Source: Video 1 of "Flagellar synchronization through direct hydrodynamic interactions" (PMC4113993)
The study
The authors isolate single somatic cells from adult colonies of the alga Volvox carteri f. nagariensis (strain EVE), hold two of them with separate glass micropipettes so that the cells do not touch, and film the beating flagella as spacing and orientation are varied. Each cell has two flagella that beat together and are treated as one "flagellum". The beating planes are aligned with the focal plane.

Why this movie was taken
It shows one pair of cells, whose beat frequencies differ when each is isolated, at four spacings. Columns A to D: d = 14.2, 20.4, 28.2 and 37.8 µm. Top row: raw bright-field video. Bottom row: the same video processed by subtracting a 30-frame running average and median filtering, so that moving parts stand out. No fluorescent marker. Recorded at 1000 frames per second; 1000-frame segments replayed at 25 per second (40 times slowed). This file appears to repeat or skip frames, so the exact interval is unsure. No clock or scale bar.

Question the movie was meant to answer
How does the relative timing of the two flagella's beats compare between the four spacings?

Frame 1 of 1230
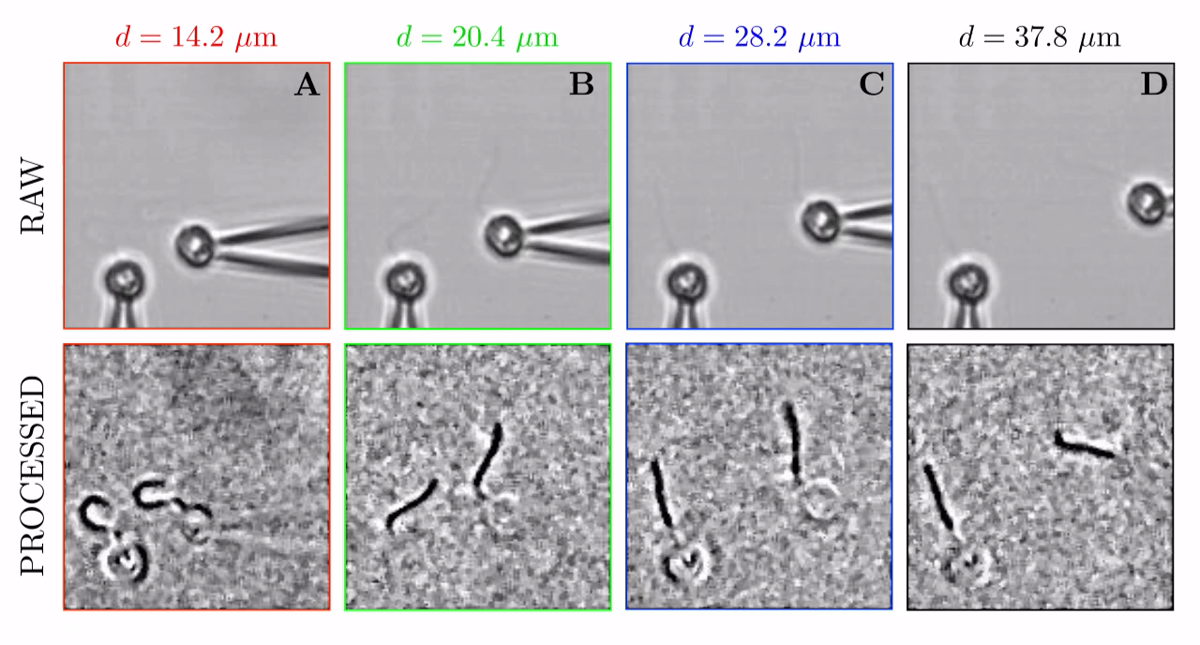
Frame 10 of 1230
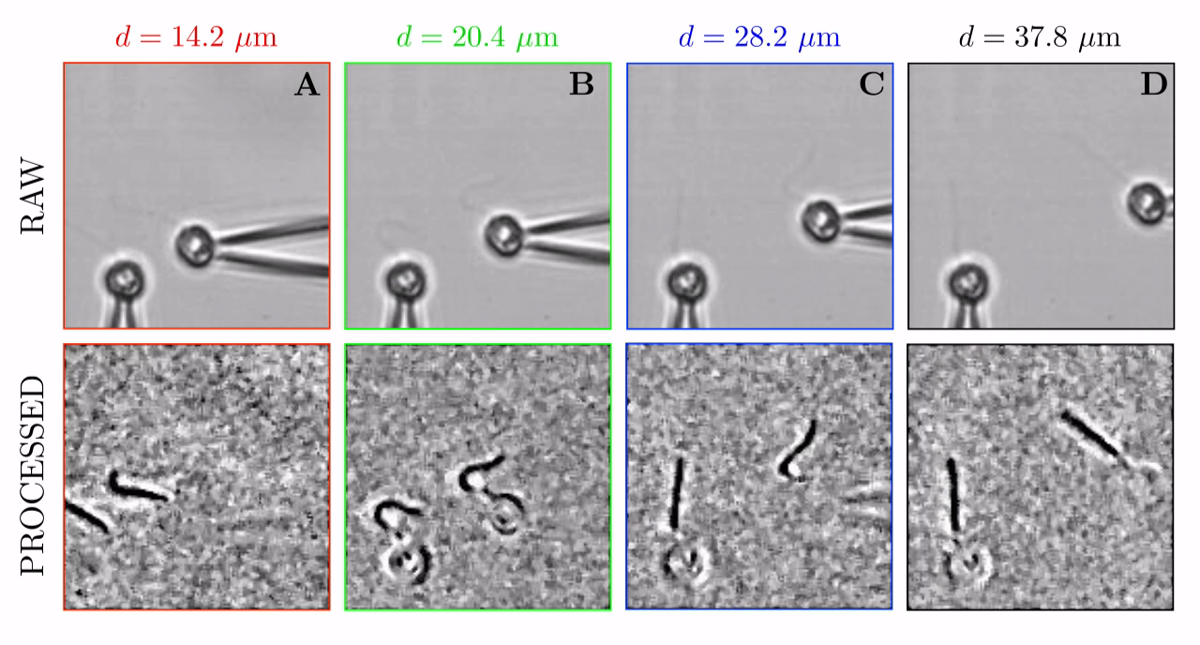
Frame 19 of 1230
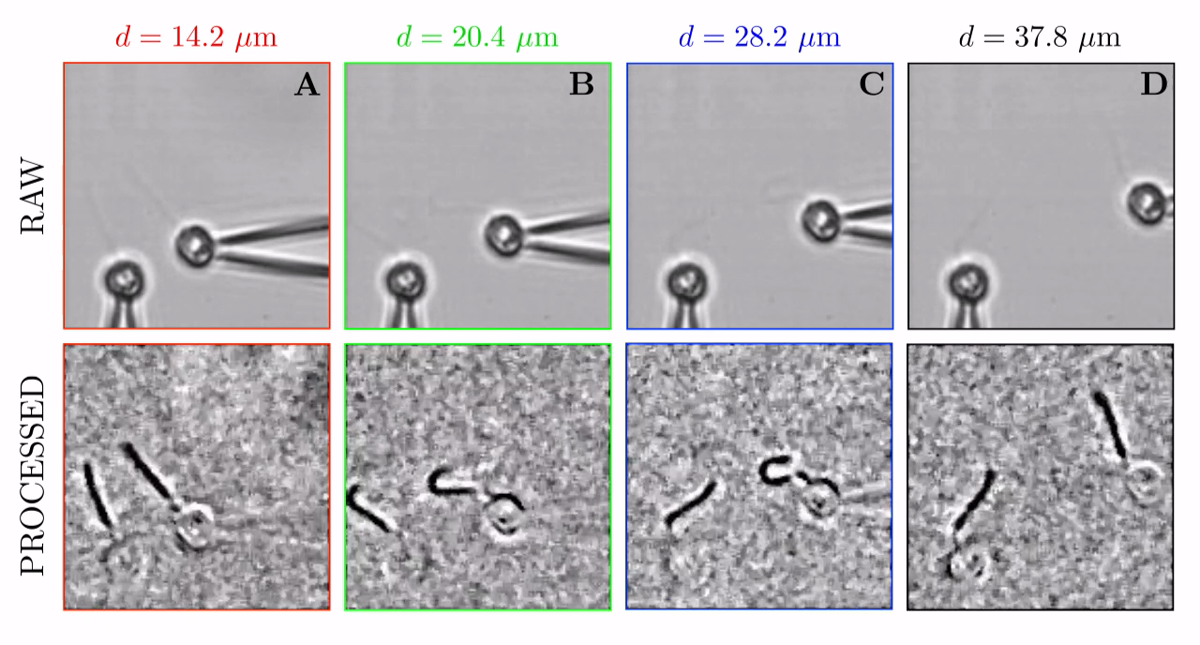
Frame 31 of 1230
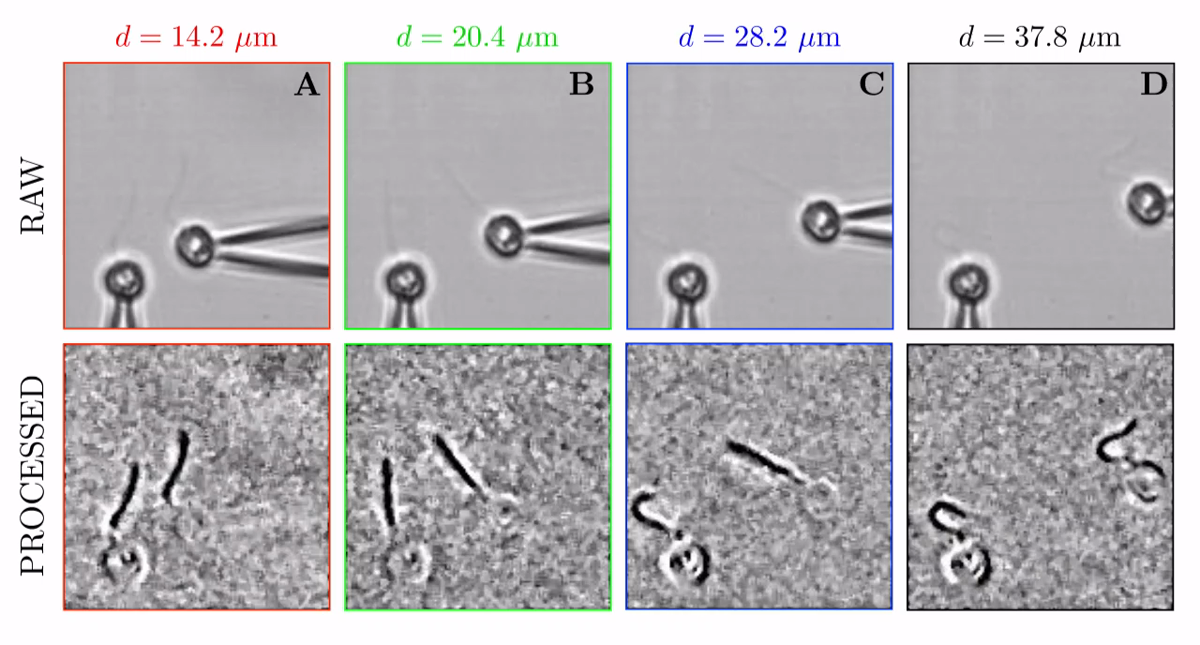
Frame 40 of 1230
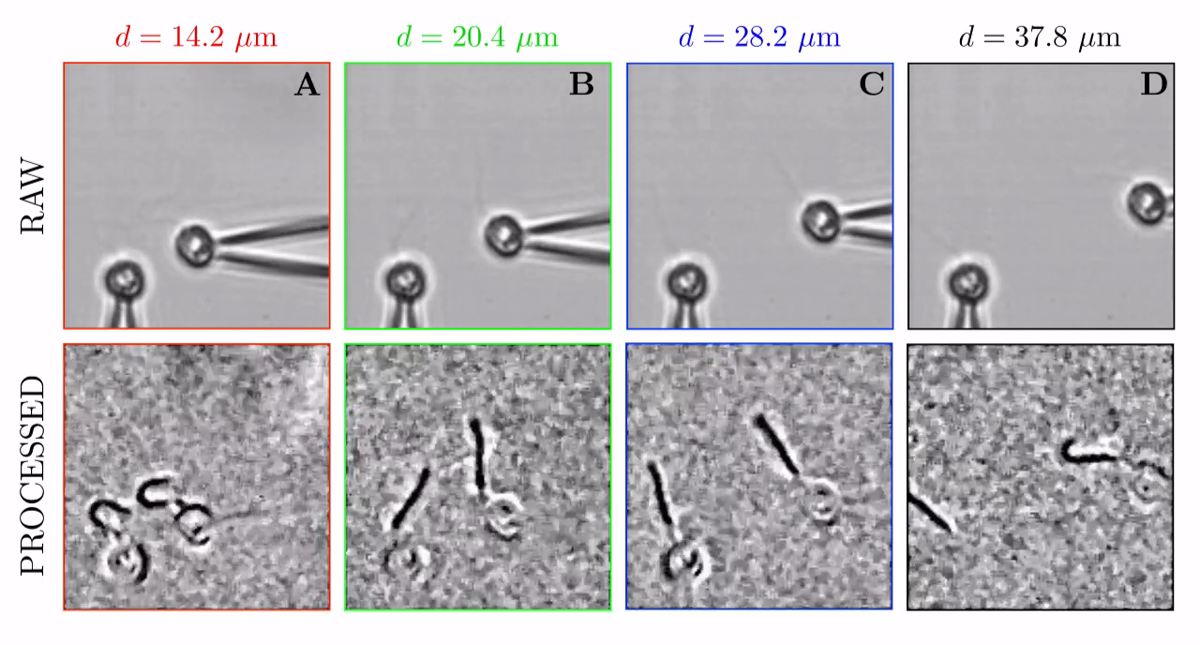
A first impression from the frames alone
The slower right cell leads slightly when the pair is locked at the closest spacing. At 14.2 µm the right flagellum repeatedly forms its basal bend first while the left is still straighter (frames 31, 229, 343, 618, 1201). In the wide pairs the right cell is the slower one. In a simple locked pair the faster oscillator should lead. The reversed lead could mean that proximity speeds the right cell or slows the left, that the preferred phase is shifted, or that different waveforms and mounting angles bias the phase zero by a similar amount.

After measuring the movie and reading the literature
Slower cell bends first, but sweeps later
In one pair of algal cells beating in step at close range, the naturally slower cell runs a few milliseconds ahead in its own beat, yet because it is mounted at a tilt its flagellum passes upright later than its neighbour's in all 31 beats, so who "leads" depends on how timing is read.

What cannot be tested comes first. There is one pair, one second per spacing, and no recording with the cells swapped, the tilts matched or the beat reversed. Video 2 has one flagellated cell per pair. The cause is therefore inferred.

The observation holds. The right cell is slower in both wide recordings, 29.2 and 30.5 Hz against 31.2 and 32.4 Hz. At 14.2 µm the pair is locked. The early basal bend is visible by eye in frames 31–34 and 619–622. Correcting the right flagellum for its tilt, it is first at the upright-shaft mark in 27 of 31 beats with a 20° correction and 31 of 31 with 30° or 35°, by a median 1.0 to 4.4 ms. So the lead does not vanish in the body frame, but its size depends on the tilt assumed.

Read as direction in space, the order reverses: the left flagellum passes upright first in 31 of 31 of the same beats, by 2.3 ms. The right cell's beat envelope is rotated 20–35°. This is among the explanations the reader offered: mounting angle biases the phase zero.

At 20.4 µm, also locked in this segment, the left leads in space in 30 of 30 beats and in the body frame in 30 of 30 at 20–25° but only 19 of 30 at 35°. Whatever tilt is chosen, the lag moves about 0.13 cycle toward the faster cell between the two spacings. That is what ordinary locking of unequal oscillators predicts when coupling weakens.

Fitting that model to all four spacings puts the neutral phase between −0.115 and −0.025 for four distance laws, always below the lag at 14.2 µm. Measured from there the faster cell still leads. These values are nearer to matched posture in space than to matched body shape. I infer that the fluid aligns sweep direction and the tilted cell must run early in its own beat.

Against this: the wide pairs alone leave the neutral phase open, unrotated shapes match poorly, an early box-crossing test in the overlapping pair was noisy and gave a left lead, and tilt is confounded with downstream position. Rotor theory predicts the downstream cell lags.

The source paper subtracts Δ0 in Fig 1 and calls it ≃ 0. Its supplement, using lab-frame boxes, shows coinciding peaks at 14.2 µm and often an earlier left at 20.4 µm, so the shift is partly plotted, not discussed. A modest new case of known behaviour.

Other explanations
1) Preferred phase truly shifted by relative position, downstream cell ahead (about 20%). For: the fitted neutral phase is about 0.12–0.24 cycle from the same-shape state. Against: Volvox rotor theory predicts the downstream rotor LAGS. Tilt and position are confounded in 1 of 1 pair; not separable here.

2) Proximity speeds R or slows L so R is intrinsically faster (about 7%). For: locked frequency 30.7 Hz exceeds R in D (29.2), and L in A is below both its wide values. Against: both follow from locking at a frequency between the two; R in C is already 30.5; L leads in B. Not directly testable once locked.

3) Close-range waveform change moves shape markers without moving phase (about 5%). For: the paper reports waveform change with spacing. Against: averages in A align with D at zero phase shift and zero rotation (correlation 0.91–0.93), but phase was assigned from wide-pair templates, so this check is partly circular.

4) Compression, frame-skip or tracking artefact (about 3%). Against: both cells share each frame, the order is visible by eye, and counts reach 31 of 31.

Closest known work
PMC4113993 (source, opened) is nearest: same pair, detuned locking with Δ0 ≃ 0. Left as new: the signed lag, its reversal between body and lab frame, and its shift with spacing as a discussed result.

PMC4528573 (passages opened): Volvox waves and rotor pairs. Same: non-zero locked lag that changes with frequency mismatch. Differs: theory or intact colonies, and the downstream rotor lags; here the downstream cell leads in body frame at the closest spacing.

PMC3973360 (passages opened): Chlamydomonas cis flagellum lags trans while locked; trans is intrinsically faster. Same: small persistent lag. Differs: two flagella on one cell, the faster leads.

PMC10556628 (passages opened): model of cilia on tilted trajectories with non-reciprocal coupling and metachronal lag. Differs: theory; tilt is relative to the surface, not between cells.

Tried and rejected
Pixel principal components failed to give phase. One script returned no output and was rewritten. Box-crossing peaks were unreliable in A and there disagree with the final reading; replaced by per-beat shaft angles with the other flagellum masked. Shaft angles were ignored where the flagellum is hooked. An Adler fit on C+D alone is uninformative. Video 2 cannot test a two-flagellum lag. L's flagellum is cropped at the left edge in late recovery, so timing there carries little weight.

